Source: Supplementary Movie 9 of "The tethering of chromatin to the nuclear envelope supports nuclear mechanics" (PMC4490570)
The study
The authors film the nuclear envelope in living Schizosaccharomyces pombe, a yeast without lamins, reconstruct its 3D outline over time, and test how attachment of chromatin to the envelope relates to nuclear shape. They also measure isolated nuclei with optical tweezers.

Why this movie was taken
It shows a nucleus of the temperature-sensitive cdc25-22 strain, which is held in G2 while cell and nucleus keep growing without added chromatin. The envelope is marked with Cut11-GFP, a nuclear pore membrane protein. Right: three neighbouring z-slices (0.4 µm apart, grey) with the fitted contour in red; the labels read z stack 7, 6, 5 in the first frame and 4, 3, 2 in the last. Left: the 3D rendering, coloured by size of local deformation (0 to 200 nm, dark blue to dark red). Stated timing is one stack every 2.5 s for 5 min, but the file has about 85 frames and no clock. Scale bar 1 µm (slices only).

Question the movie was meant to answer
How does the shape of the nuclear envelope behave over time in a cdc25-22 nucleus?

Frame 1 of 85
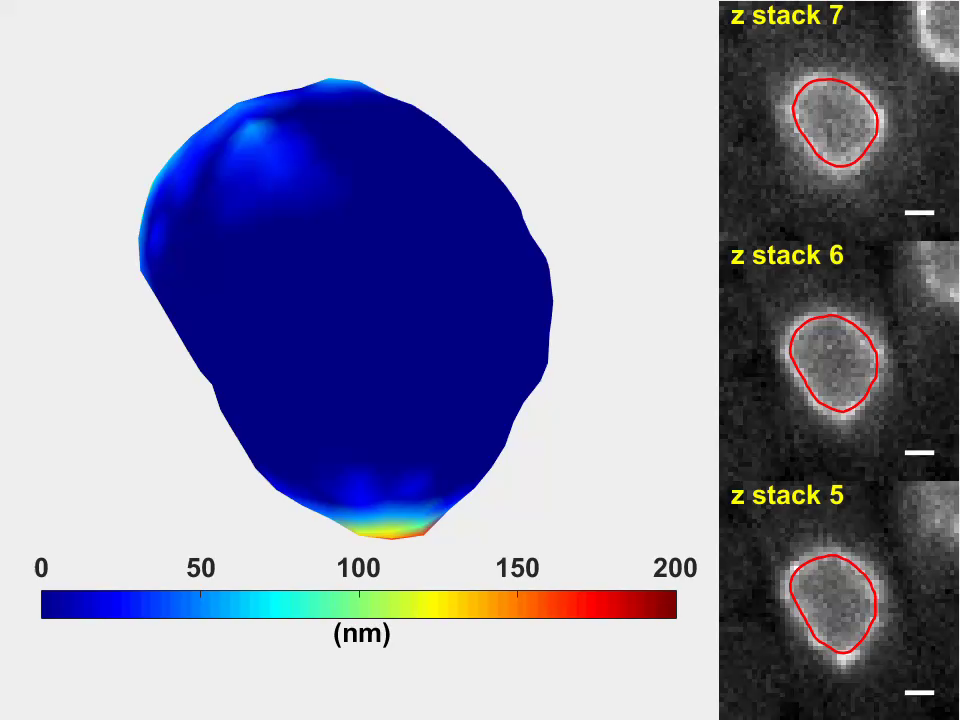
The nucleus is a closed double membrane around chromatin. Fission yeast has no lamina, so stiffness must come from the membrane itself and from chromatin, which in this yeast is tethered to the envelope by inner-membrane proteins. In other work, microtubule bundles linked to the nucleus, notably at the spindle pole body, push and pull on it during interphase. In cdc25-22 at restrictive temperature, the phosphatase that activates Cdk1 for mitosis fails, so the cell stays in G2 and the nucleus enlarges without more DNA. The movie asks whether an envelope with more surface for the same chromatin still holds its shape.

The envelope is intact and continuous, as Cut11-GFP makes an unbroken rim about 3 to 4 µm across, but it is already egg-shaped rather than round. It tapers to one end, where the rendering gives a local deformation of roughly 100 to 160 nm; the broad end has only shallow bulges of about 50 nm or less, and most of the visible surface is near zero. Cut11 is brightest at the tapered tip in slice 5, perhaps from clustered pores, folded membrane or the spindle pole body. The fitted contour stops just inside that tip, so the protrusion may be underestimated. Whether a force sustains it cannot be told from one frame.

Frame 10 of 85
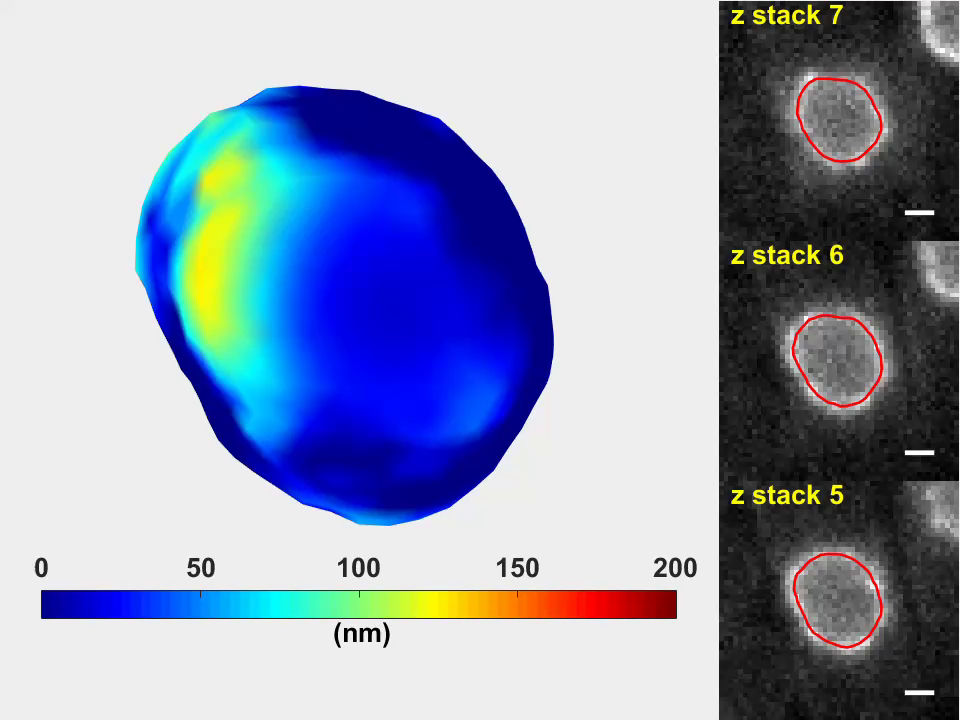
The envelope gives up one protrusion and bulges elsewhere within about nine frames, probably some 20 to 30 s, so its deformations are transient rather than a fixed egg shape. The tapered end holds above 100 nm at first, then weakens and has nearly flattened by frame 7. The opposite broad end meanwhile rises to about 130 to 150 nm, then eases. By frame 10 the nucleus is rounder and Cut11 still forms a closed rim, so the tip was lost without visible rupture.

Loss of the bright Cut11 spot along with the tip in slice 5 fits folded or crowded membrane there, although a pore cluster or spindle pole body could have left these slices. Probably microtubules push locally on a slack envelope, and membrane tension and chromatin tethers pull it back; neither is labelled. The broad ridge on the near face appears only in frame 10, so it could partly reflect the fit between z-slices.

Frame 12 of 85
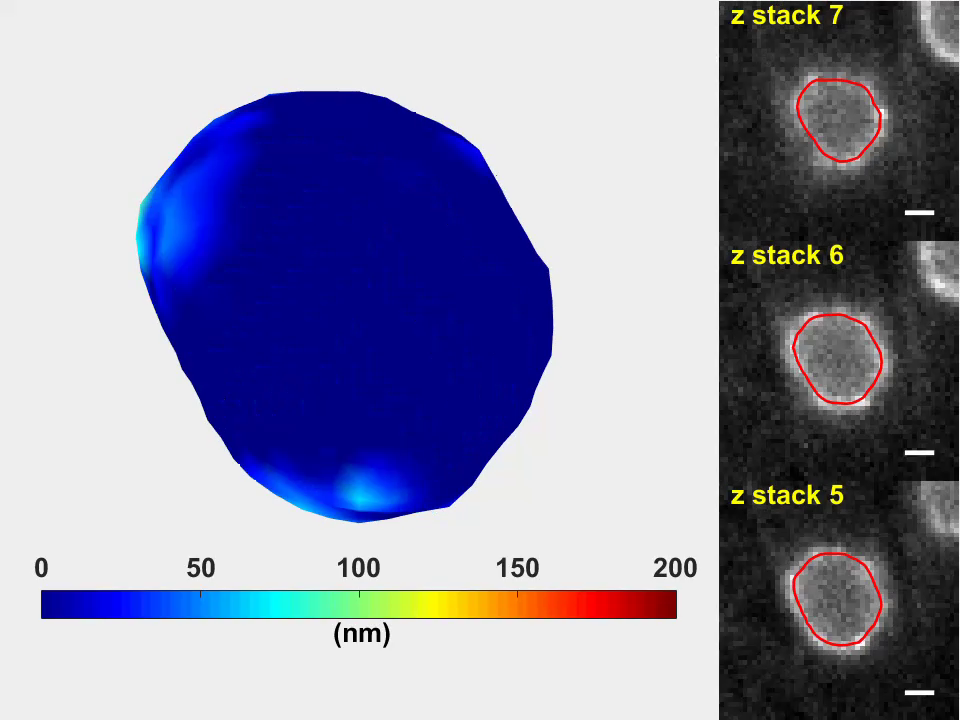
The envelope relaxes most of its measured deformation within two frames, probably 5 to 7 s, faster than the earlier exchange of bulges. The ridge on one flank first narrows into a bulge of about 140 nm, while a second bulge of about 160 nm appears roughly a third of the way around the nucleus. One frame later, both have dropped to about 50 to 75 nm at nearly the same sites, and the rest of the visible surface reads near zero.

Such fast reversal suggests an elastic envelope yielding to brief pushes, probably from microtubules, and recoiling through membrane tension and chromatin tethers rather than being remodelled by new membrane. The Cut11 rim stays closed. However, its outline in the slices changes only slightly, and these bulges are about one pixel high, so the simultaneous drop across the near face may partly reflect a shifted reference fit. That keeps the broad ridge doubtful, though its flank bulge persisted.

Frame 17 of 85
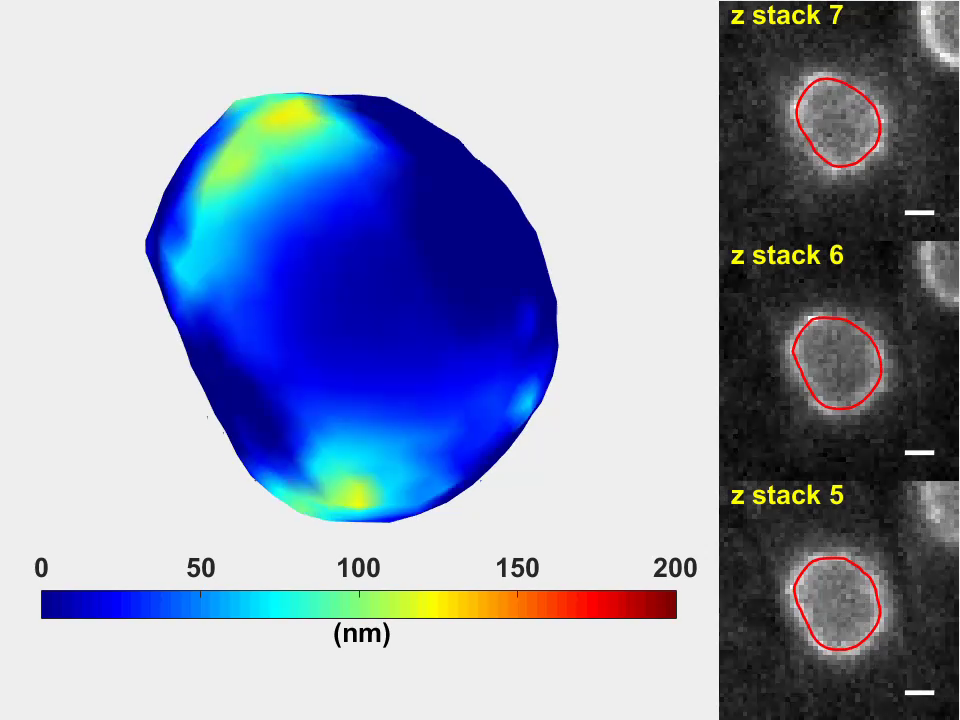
The envelope keeps yielding at the same two regions, one on the upper flank and one at the opposite end, so its deformation recurs locally rather than wandering freely over the surface. Over about 12 to 18 s the flank bulge reaches about 125 nm, subsides, and returns nearer the adjoining end; the opposite bulge peaks at about 160 nm, subsides, and returns at about 120 nm. The flattened side between them stays near zero in frame 17, and the Cut11 rim remains closed.

Recurrence at fixed sites fits repeated pushing by microtubule bundles, or patches with few chromatin tethers, where slack membrane gives way easily; neither is labelled. However, the amplitudes rise and fall almost every frame while the Cut11 outline barely changes, and a contour notch in slice 5 at frame 16 has no matching rim indentation. The rapid drop I earlier read as elastic recoil is therefore within this flicker, and its speed should not be trusted.

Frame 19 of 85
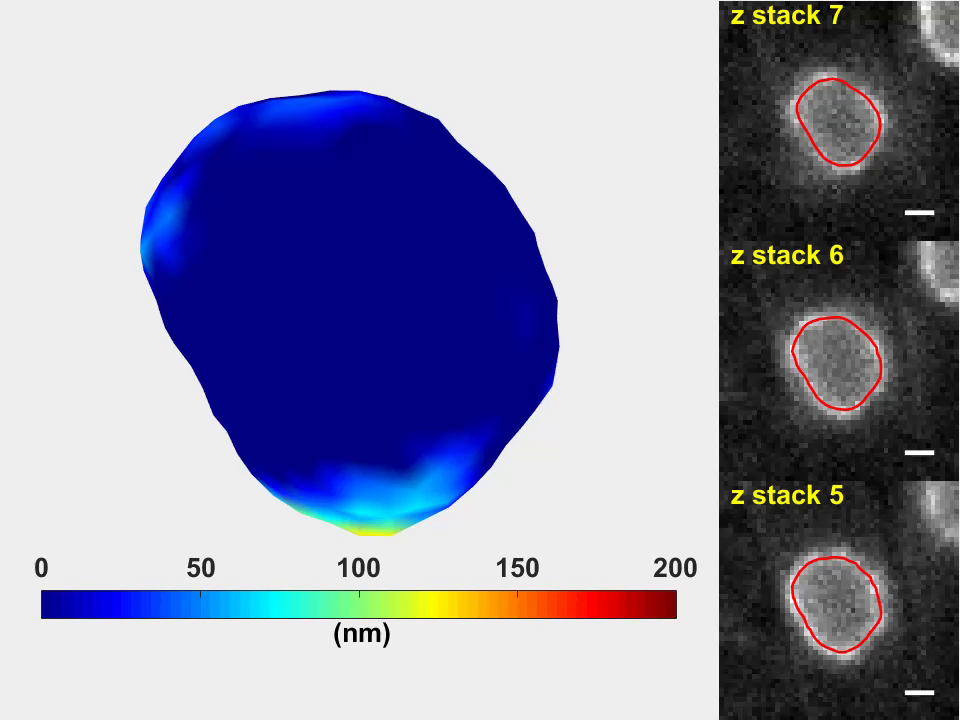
The envelope lets one bulge subside while holding the other, so its two recurrent sites can behave independently. Over two frames, probably 5 to 7 s, the upper flank falls from about 125 nm to below 50 nm, whereas the opposite end stays near 100 to 120 nm and its peak shifts to the extreme tip. In slice 5 the fitted contour reaches slightly farther at this end, and the Cut11 rim stays closed.

A whole-nucleus shift in the reference fit would not easily spare one end, so part of the difference is probably real: perhaps a microtubule bundle still pushes there, or slack membrane collects where chromatin tethers are sparse. Two frames cannot separate this from the flicker noted earlier. The side between the sites looks slightly concave yet reads near zero, so the scale may register only outward bulges; my earlier "near zero" regions need not have been undeformed.

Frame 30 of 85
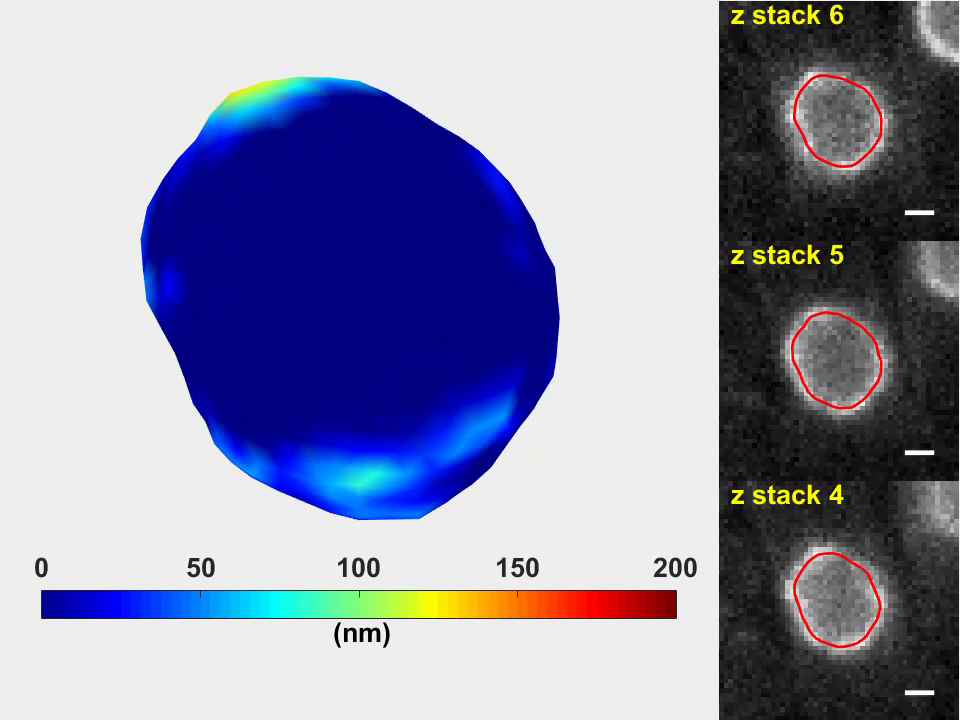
The envelope now keeps its upper end pushed out for longer than the frame-to-frame flicker: the bulge reads about 100 to 110 nm in frames 20 to 23, dips to about 80 nm in frame 24, peaks near 140 nm around frames 25 to 26, and then stays between about 90 and 120 nm to frame 30, probably some 25 to 35 s in all. Its peak shifts between shoulder and apex. The opposite end instead bulges in brief bursts: it reads about 60 to 75 nm to frame 23, about 130 nm in frame 24, about 60 to 70 nm in frames 25 to 26, nearly 140 nm in frame 27, and eases to about 80 nm. The relaxation I reported at frame 19 was therefore only a brief dip, and the two ends differ in timing.

Sustained bulging of one region fits longer microtubule contact or slack, weakly tethered membrane, neither labelled. Mild elongation of the whole nucleus could raise both ends, but not the alternation of frames 24 to 26. The burst in frame 27 is the better supported one, as the slice 6 contour also reaches farther there. The faint band across the near face at frame 25 is gone by frame 26, so it is not good evidence of a ridge. The Cut11 rim remains closed.

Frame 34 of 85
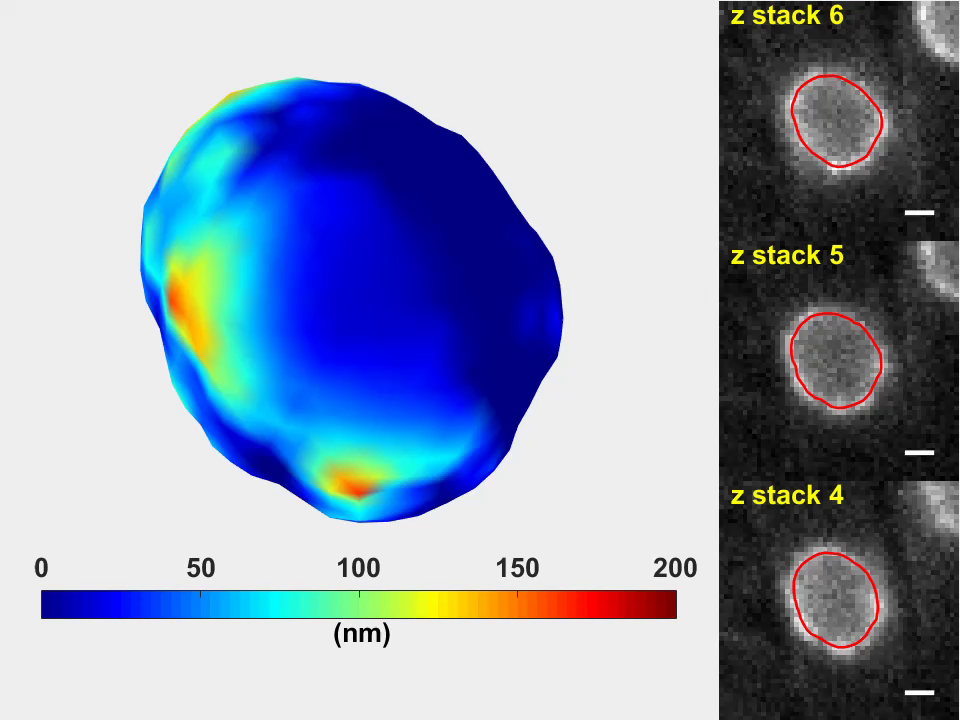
The envelope ends its sustained push at the upper end, which falls from about 120 nm to about 70 nm by frames 31 to 32, while the opposite end rises again to about 125 nm at frame 32. That lower bulge stays above 100 nm for three frames as its peak moves from one side to the tip, so the two ends again differ in timing.

In frame 34 the lower bulge reaches about 160 nm and the previously quiet flank reads about 150 to 160 nm, with a raised band joining the two. A shoulder bulge of about 100 nm in frame 33 may be its start, perhaps as a microtubule bundle slides along slack membrane, though neither force nor tethers are labelled. However, the flank peak lies on the near face, and the Cut11 rim and contours in slices 4 to 6 barely change. It is either out of these planes or a z-fit error, like frame 10's ridge.

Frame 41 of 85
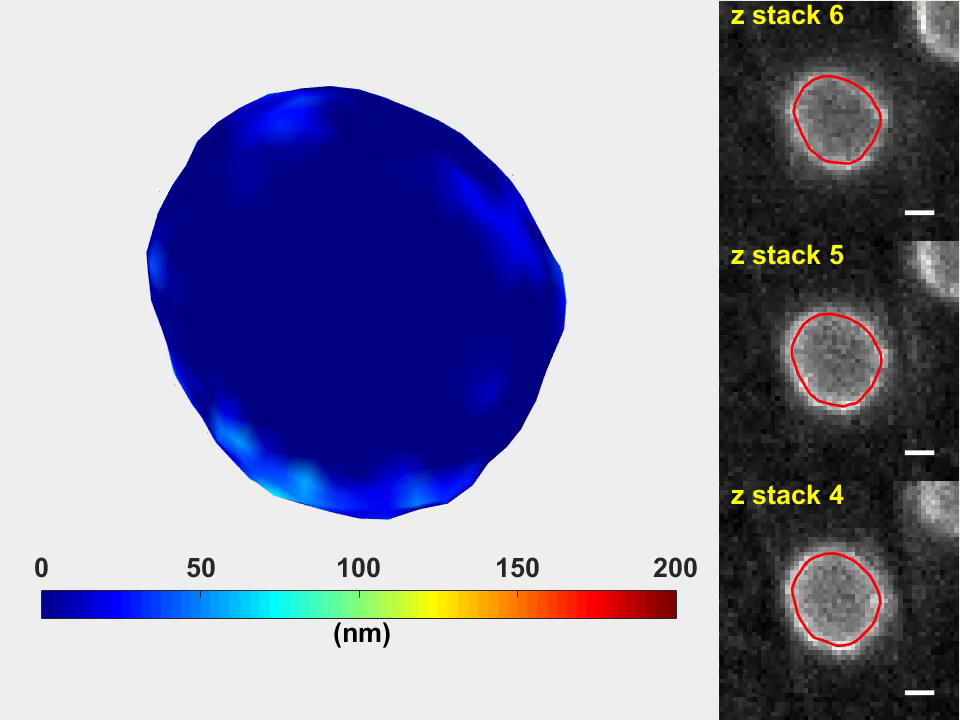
The envelope settles to a smoother, rounder shape, with its lower end the last region to stay pushed out. That end drops from about 160 nm to about 90 to 100 nm by frame 35, hovers near 75 to 100 nm through frame 39, and reads only about 60 nm in frame 41. The upper shoulder rises to about 90 nm in frames 36 to 37, then subsides. The contour in slice 4 is also less elongated than at frame 34, which supports some real relaxation, probably as pushing eases and membrane tension and chromatin tethers round the nucleus up.

The flank bulge of frame 34 is gone one frame later, so I now favour a z-fit error over a sliding microtubule bundle. Frame 40 strengthens this: a raised ring, up to about 125 nm, circles the near face for a single frame while the Cut11 rim barely changes. One calm frame does not show that fluctuations have stopped.

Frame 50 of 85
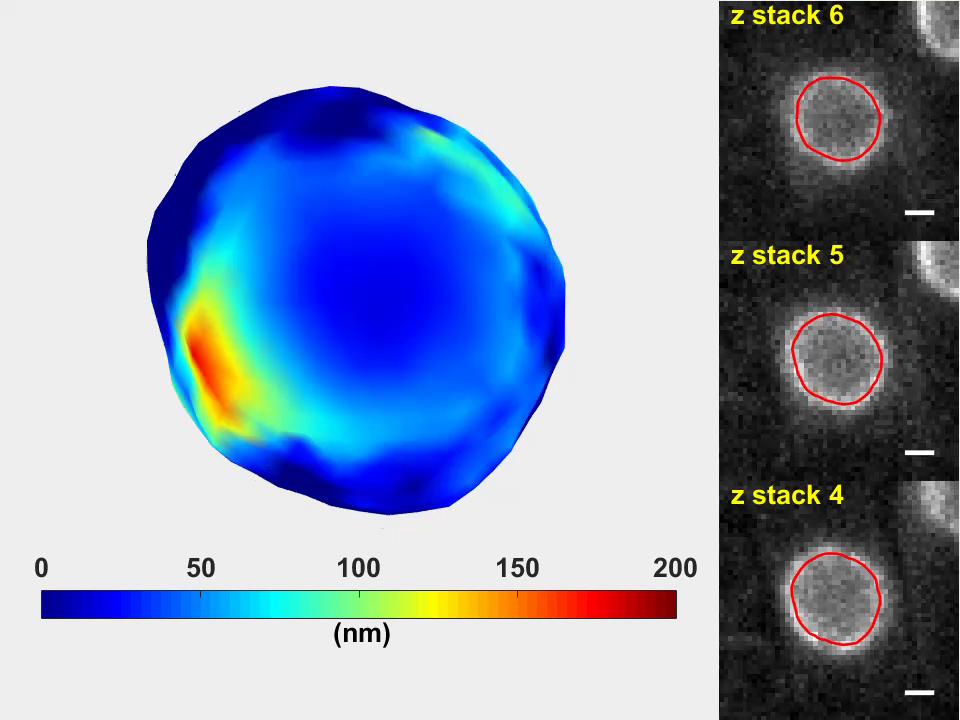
The envelope stays calm for only a few frames, then starts to deform again, now mainly on the flank beside the lower end. That flank reads about 60 to 80 nm in frames 43 to 44, is weak in frame 45, climbs to about 170 nm in frame 47, drops to about 80 to 100 nm in frame 49 and is back near 170 nm in frame 50. Its return over probably 25 s suggests a locally compliant patch, perhaps with few chromatin tethers or under repeated microtubule pushing, neither labelled. If it is the flank that flashed in frame 34, dismissing that bulge as purely a fit error was too strong.

The height is less secure than the site: in frame 50 the peak sits on a raised ring around the near face, like frame 40's, while the contours in slices 4 and 5 hardly change, so the z-fit probably inflates it. The upper shoulder also rises briefly, to about 110 nm in frame 47. The Cut11 rim remains closed.

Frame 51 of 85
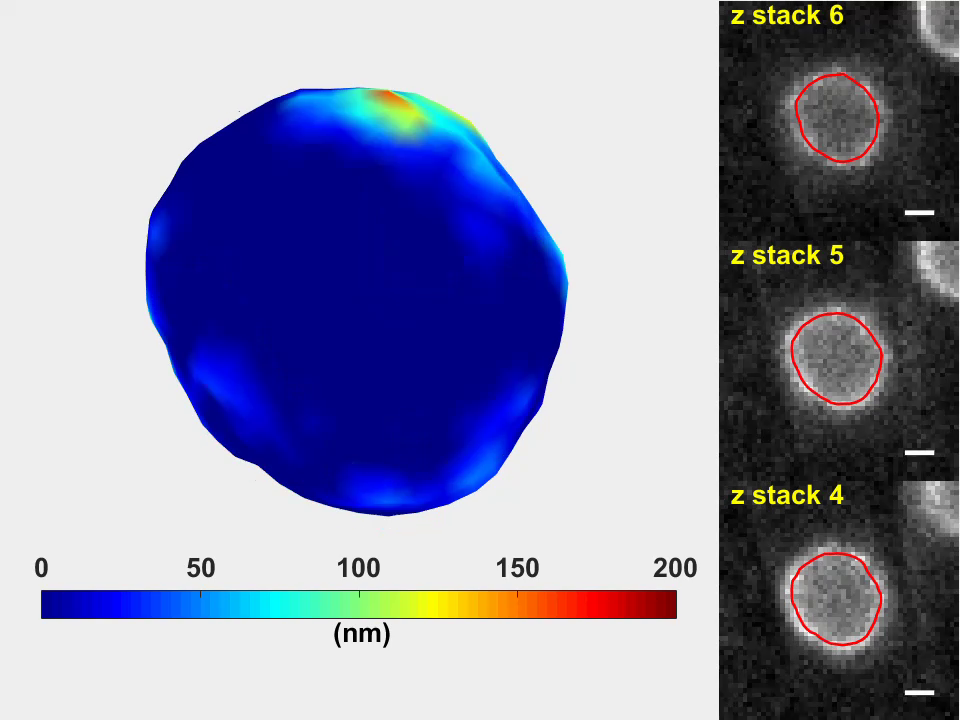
The envelope's largest deformation moves in a single frame, probably 2.5 to 3.5 s, from the flank beside the lower end to the upper end, one of its recurrent sites. The flank drops from about 170 nm to below 50 nm, while the upper apex rises from about 50 nm or less to about 150 to 160 nm beside a shoulder that already read about 90 to 100 nm.

Both changes have some support in the slices. At the upper end the contour reaches about 50 to 110 nm farther in all three planes, most clearly in slice 6, where it becomes pointed; at the flank it draws in by about 50 to 90 nm. A microtubule bundle may be pushing at the upper end, or slack membrane may be shifting between weakly tethered patches, but nothing labelled separates these. The flank's loss also coincides with that of the near-face ring, so the rest of frame 50's height was probably z-fit error, and this one-frame drop should not be read as recoil speed. The Cut11 rim stays closed.

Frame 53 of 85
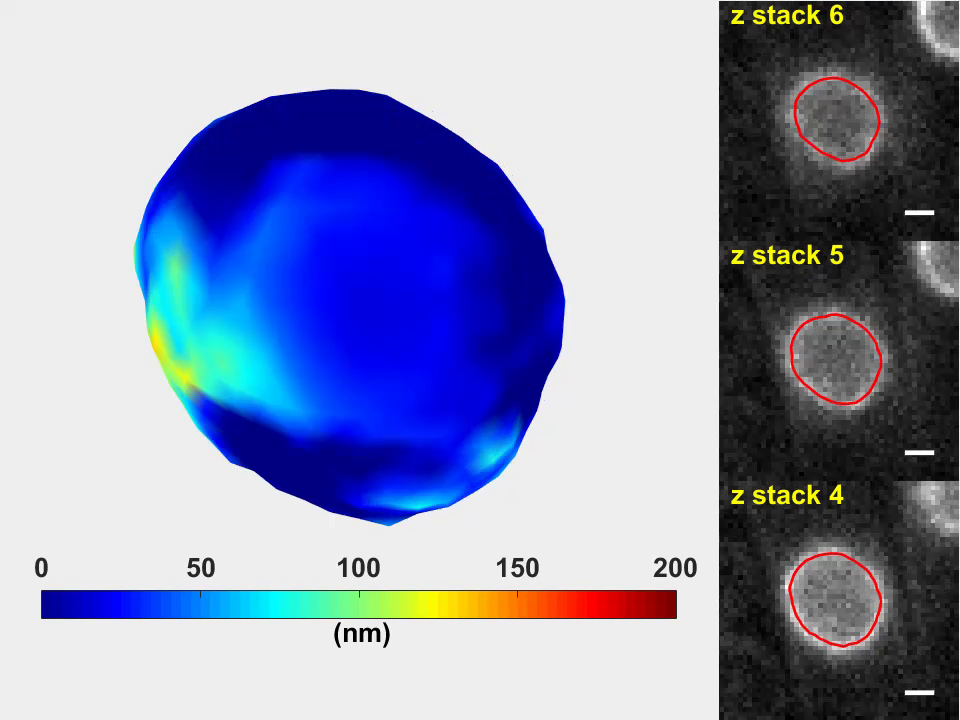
The envelope pulls in the bulge at its upper end over two frames, probably 5 to 7 s, and then pushes out along one flank. The upper end falls from about 160 nm to about 80 to 90 nm, now centred on the shoulder, and reads near zero by frame 53. The contour in slice 6 also loses its pointed apex, so some real retraction is likely, probably as a microtubule push ends and membrane tension rounds the envelope. The flank rises from about 50 to 60 nm to about 125 to 130 nm, while the lower end stays near 70 nm.

The flank bulge probably includes some real displacement, as the contour in slice 4 reaches very slightly farther there. However, the centre of the near face rises with it in the same single frame, which points to z-fit error in part. Slack membrane moving from the upper end to the flank is possible, but the timing alone does not show it. The Cut11 rim remains closed.

